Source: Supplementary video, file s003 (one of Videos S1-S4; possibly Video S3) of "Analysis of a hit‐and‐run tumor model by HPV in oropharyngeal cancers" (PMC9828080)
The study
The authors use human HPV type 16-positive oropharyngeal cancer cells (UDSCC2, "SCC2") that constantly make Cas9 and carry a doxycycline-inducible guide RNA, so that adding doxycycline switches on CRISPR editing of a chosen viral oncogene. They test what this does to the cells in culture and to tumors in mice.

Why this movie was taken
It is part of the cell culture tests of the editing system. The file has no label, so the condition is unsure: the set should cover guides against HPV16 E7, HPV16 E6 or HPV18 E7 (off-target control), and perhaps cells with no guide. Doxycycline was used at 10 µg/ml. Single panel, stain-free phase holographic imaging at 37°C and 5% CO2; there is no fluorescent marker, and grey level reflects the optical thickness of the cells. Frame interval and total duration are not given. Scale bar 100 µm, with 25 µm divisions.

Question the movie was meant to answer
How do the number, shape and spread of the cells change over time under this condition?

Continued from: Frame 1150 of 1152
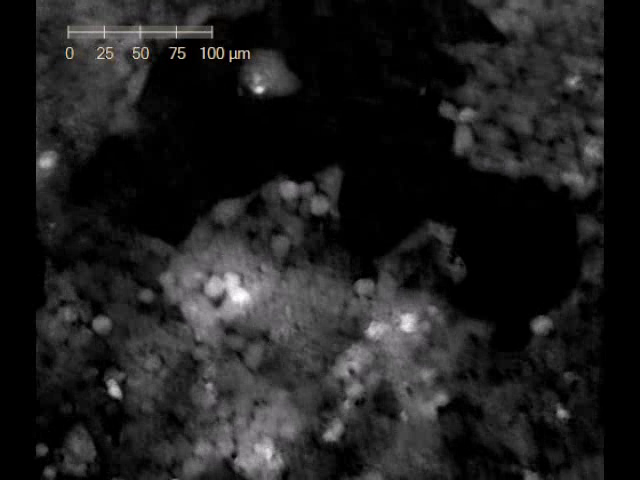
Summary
These HPV16-positive carcinoma cells proliferated from scattered individuals into fused epithelial sheets. From other work, E6 removes p53 and E7 inactivates RB, and Cas9 cutting of either gene can cause arrest and death in HPV-positive cervical cancer cells [PMC7409089]. At frame 1, roughly two dozen separate cells occupied mostly open substrate. The field then drifted by about 180 µm up to around frame 217, and the first group left it, so growth can only be judged after that. Rounding, cleavage and respreading were already clear by then (frames 95-101 and 163-201) and continued to the end (frames 1145-1147). From about frame 229 the field hardly drifted, so division and spreading best explain the expansion. Gaps opened and closed as cells rounded and respread, free edges smoothed by frame 1027, and the main and right-hand sheets were joined by about frame 1083. Shrinking or fragmenting cells, cavities and probable failed divisions were scattered throughout without halting growth. Junctions and edge tension are inferred, because nothing was labelled.

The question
The movie answers this clearly in direction and partly in detail. Cell number rises strongly, shape shifts from separate spindle, polygonal and round cells to flattened cells packed in sheets, and coverage grows from about 14% of the field at frame 229 to 25% at 601, 44% at 919 and about half at the end. Exact counts are unreliable because of early drift, entry across the edges and merged cell borders, and rates cannot be given without a frame interval. The movie does not reveal the condition. Measured the same way, two of three companion movies also expand from frame 229 to the end, though to smaller final coverage (about 8% to 29% and 6% to 17%), while one stays near 4% with no sheet forming. Their guides are not labelled either. Sustained growth here fits an off-target or no-guide culture and argues against a uniform, strong block, but incomplete E6 or E7 editing remains possible.

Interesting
First, an unusually large cell rounded three times without resolved daughters: the large oval cell (frames 525-569), the flat cell beside the gap (769-818) and a larger one near the channel (1087-1125), with spheres of about 24, 25 and 30 µm. The first two are probably one cell; the third may be. Repeated failed cytokinesis and polyploidy could explain this, and in primary fibroblasts failed cytokinesis alone does not stop the cycle [PMC554097]. HPV-linked mitotic errors or Cas9 damage are guesses. Confidence is moderate to low, since daughters may overlap. Imaging histone and membrane reporters, with and without Cas9 or guide, would test it.

Second, a cell at the base held a dark cavity that enlarged, vanished by frame 896, reopened by about 945 and collapsed again between 1091 and 1129. A vacuole, a cell-in-cell structure or a cell spread around bare substrate is possible. Confidence that it changed is good, but its identity is uncertain. Phase-wrapping can mimic a hollow in the thickest bodies, though this rim is not unusually thick. Confocal imaging with membrane, lysosome and fluid-uptake dyes would distinguish these.

Third, beside the scale bar, one body of a pair turned into a hollow sphere that swelled and collapsed (frames 775-811), while the attached cell under it survived, lobed and drew back together with ghost-like remains nearby. Swelling and lysis of a dying cell beside a living one fits. Whether the survivor was one cell or two is unclear, and confidence about why it did not expand is low. Tracking many isolated cells with cell-cycle and viability reporters, then genotyping them, would test it.

